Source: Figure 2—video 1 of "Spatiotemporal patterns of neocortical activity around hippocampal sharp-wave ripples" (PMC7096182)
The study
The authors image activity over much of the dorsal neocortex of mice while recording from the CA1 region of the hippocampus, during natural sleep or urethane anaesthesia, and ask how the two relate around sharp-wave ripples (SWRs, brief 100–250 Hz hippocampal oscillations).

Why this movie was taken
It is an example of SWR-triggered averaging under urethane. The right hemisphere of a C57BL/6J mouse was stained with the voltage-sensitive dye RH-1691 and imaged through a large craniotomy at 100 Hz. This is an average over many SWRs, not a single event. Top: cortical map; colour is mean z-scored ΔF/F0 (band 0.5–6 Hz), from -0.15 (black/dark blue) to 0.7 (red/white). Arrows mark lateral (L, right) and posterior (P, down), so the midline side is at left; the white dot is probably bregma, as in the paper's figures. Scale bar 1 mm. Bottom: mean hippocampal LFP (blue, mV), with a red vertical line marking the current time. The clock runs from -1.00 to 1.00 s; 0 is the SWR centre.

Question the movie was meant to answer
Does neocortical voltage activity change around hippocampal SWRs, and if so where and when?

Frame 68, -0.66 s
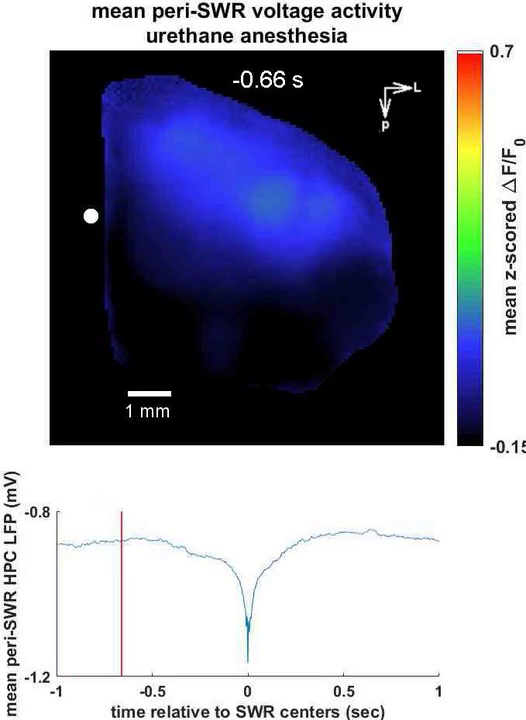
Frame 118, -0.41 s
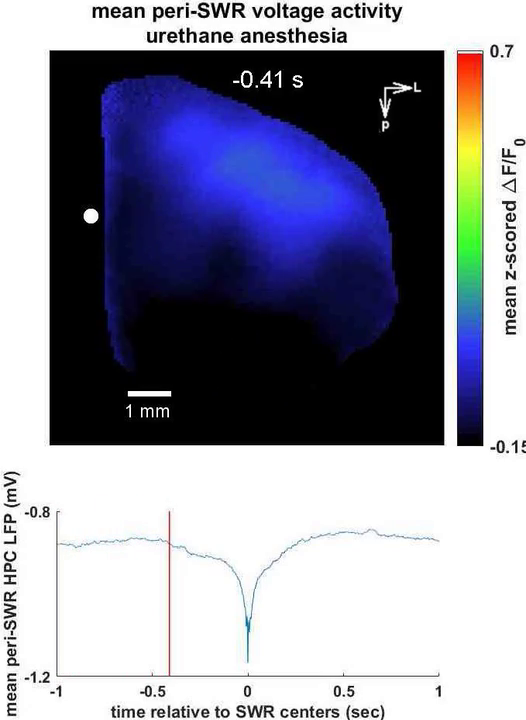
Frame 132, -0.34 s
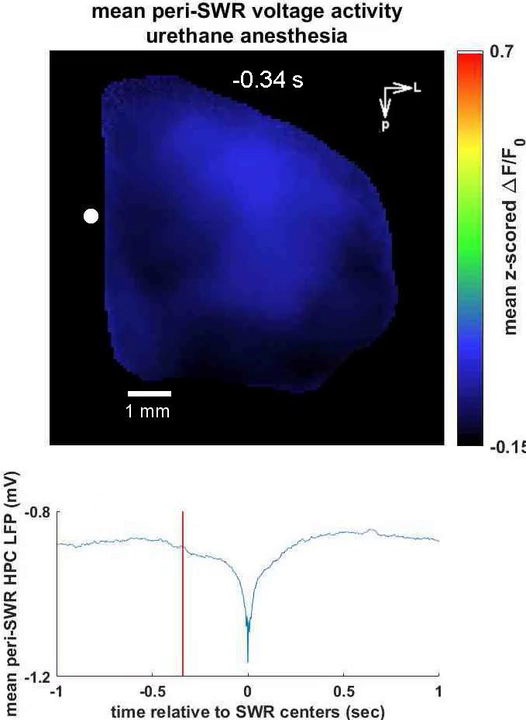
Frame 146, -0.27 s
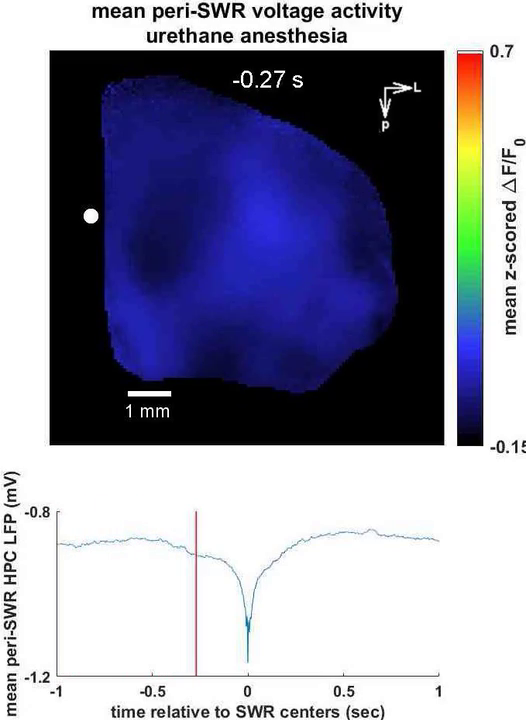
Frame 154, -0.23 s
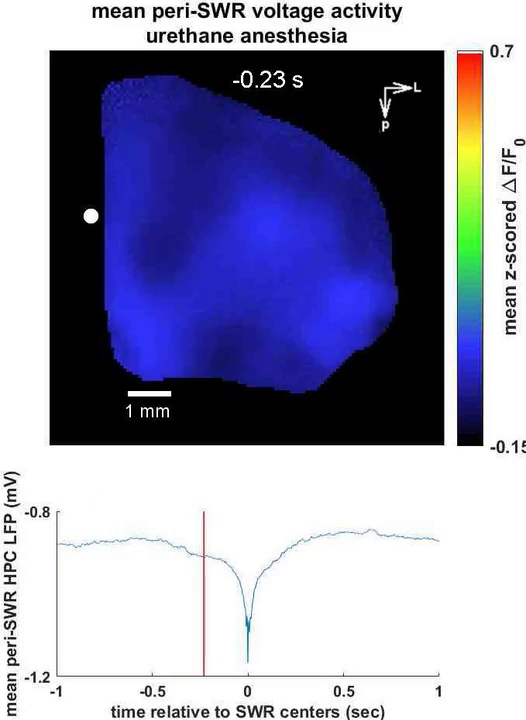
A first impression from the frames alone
The same frontolateral band reverses sign three times, opposite to posterior cortex. Seen: the oblique band that is mildly raised near -0.60 s, while posterior cortex is at the floor, has nearly the outline of the low band at -0.14 to 0.08 s, when posterior cortex peaks. A similar anterior band is raised again at 0.54-0.65 s as the posterior trough ends. The notes describe the opposition but not this shared footprint. Inference: a stable sensorimotor module may alternate with a posterior-midline module at roughly 0.6 s per half cycle, and ripples would mark one phase of that alternation rather than a travelling wave. Amplitudes are very unequal (about +0.1 or -0.1 in the band, above 0.7 behind). Any common-signal removal in the processing could also create opposition.

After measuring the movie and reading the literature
One front region mostly sits out hippocampal ripples
Around hippocampal ripples the back of the mouse cortex swings down, up and down again, while one front-side patch moves less than half as much, so the patch looks bright or dark largely by contrast, with at most a small swing of its own in the opposite direction.

Two limits first. Alternation needs raw single trials with shuffled triggers, which I cannot run; and the five averaged maps come from apparently two mice.

Around a ripple, posterior and medial cortex falls, activates, then dips. The reader saw a front-lateral band bright in the first dip, dark at the peak and bright again, and proposed alternating modules.

The shared outline is real. The brightest 15% of cortex at -0.60 s and the darkest 15% at the ripple overlap with Jaccard 0.82, against 0.08 by chance, and overlap is 0.71-0.91 in 5 of 5 maps, with voltage dye or glutamate sensor, asleep or under urethane.

The triple reversal is not. The band crosses zero twice. At the ripple it averages -0.02 against 0.42 posteriorly, and its true low comes at +0.23 s while posterior cortex is also low. The full sequence opposite to posterior cortex occurs in 1 of 5 maps, this one. The late footprint recurs in 3 of 5.

My account is graded participation. One component holds 82-94% of variance, with band weight -0.10 to +0.34 of posterior; the band's swing is 0.21-0.45 of posterior in 5 of 5 maps. A weakly participating region looks bright against a trough and dark against a peak.

Evidence against it: in 4 of 5 maps the band falls, by 0.03-0.10, as posterior rises; whole-window correlation is negative in 3 of 5; in urethane glutamate imaging the band moves strongly and early. So a small opposite component may exist.

In the 20 s unaveraged movie, front and back correlate at +0.38 (0.18 on frames with little clipping); regressing out the global mean gives -0.72. Opposition appears relative to the shared signal. A second component matches the ripple map (r = -0.96), though smooth fields alone give 0.6-0.7. Ripple triggering there lacked power.

Filtering may shape the dips: a 0.3-0.4 s pulse at 0.5-6 Hz gains troughs of 0.31-0.39 of its peak, but only 0.06-0.10 at 0.1-6 Hz; captions and Methods disagree on which was used.

The paper reports the main fact: somatosensory areas are least modulated. In 14 mice lip cortex has the least activation and generally the least deactivation, a front-lateral area is left out of Fig. 4Aiii for weak activation, and per-ripple asymmetry correlates positively with retrosplenial cortex, weakest in lip cortex. Macaque imaging shows a similar network contrast; awake mice show a global component plus mixed ones.

What remains is the small pre-ripple rise, plotted in Figs 2A and 7E but undiscussed in passages I read. Its cause is untested.

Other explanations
1. Active alternation of two modules, ripples marking one phase (about 10%). Needs single trials; not runnable. For: second component of the spontaneous movie (16%) matches the SWR map (r = -0.96; halves -0.93, -0.97), autocorrelation dips to -0.30 at 0.6 s; match survives removing linear gradients (-0.81); pre-to-SWR fall in 4 of 5 maps. Against: full opposed sequence in 1 of 5 maps, positive raw r, smooth fields alone give |r| 0.6-0.7, no noise test for the autocorrelation.

2. A small real pre-ripple anterior rise on top of graded participation (about 20%). For: band higher before than at the SWR in 4 of 5 maps. Against: reversed in urethane iGluSnFR; no SEM for the band core; about 2 mice.

3. Common-signal removal (about 5%). Global regression turns +0.38 into -0.72, so it would create opposition; but no global subtraction appears in the Methods passages read, and raw r is positive.

4. Filter side lobes as contributor to trough timing (about 70%, not exclusive). A one-sided 0.3-0.4 s pulse filtered at 0.5-6 Hz gains troughs of 0.31-0.39 of its peak at 0.36-0.44 s; at 0.1-6 Hz only 0.06-0.10. Captions say 0.5-6 Hz, Methods 0.1-6 Hz. Cannot by itself draw the band.

5. Clipping, edges, duplicated frames: not the main cause; band unclipped, inside the edge, and seen with two indicators.

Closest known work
Nearest: PMC7096182 (source, opened): same patch as least-modulated somatomotor cortex, graded, 14 mice. Left over: the small front rise before ripples, plotted (Figs 2A, 7E) but not discussed in passages read. PMC4791429 (opened, passages): macaque fMRI, default mode rises after ripples, ventral somatomotor falls significantly in one of two monkeys; differs in species, seconds-long BOLD, no pre-ripple phase. PMC9876570 (opened, passages): awake mice, peri-ripple glutamate, global first component (83%) plus components mixing elevation and reduction; differs in state. PMC7181800 and PMC7007963 (listings only): retrosplenial coupling. No open paper found describing ripple-locked reversal of a fixed sensorimotor patch.

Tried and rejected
Corrected from my first version: 'late phases fail to repeat' was too strong (late footprint 3 of 5), and 'stays near its average' ignored the pre-to-SWR fall (4 of 5); probability lowered from 80% to 65%. 'Never above zero for isolated ripples' is dropped, because the zero level of the Fig. 7 movie is uncertain and Fig. 7E shows front brightening. Ripple-triggered averaging in the spontaneous movie (21 events read off the plotted trace) showed nothing beyond 1000 shifted sets, but posterior cortex also failed, so it lacked power. PCA map match is not proof of modules: smooth fields give much of it. Band selection bias checked by defining it from the pre-SWR map: no change. Each data frame appears twice. White saturated pixels at 0.03 s were mis-inverted in the main movie, not affecting the band.

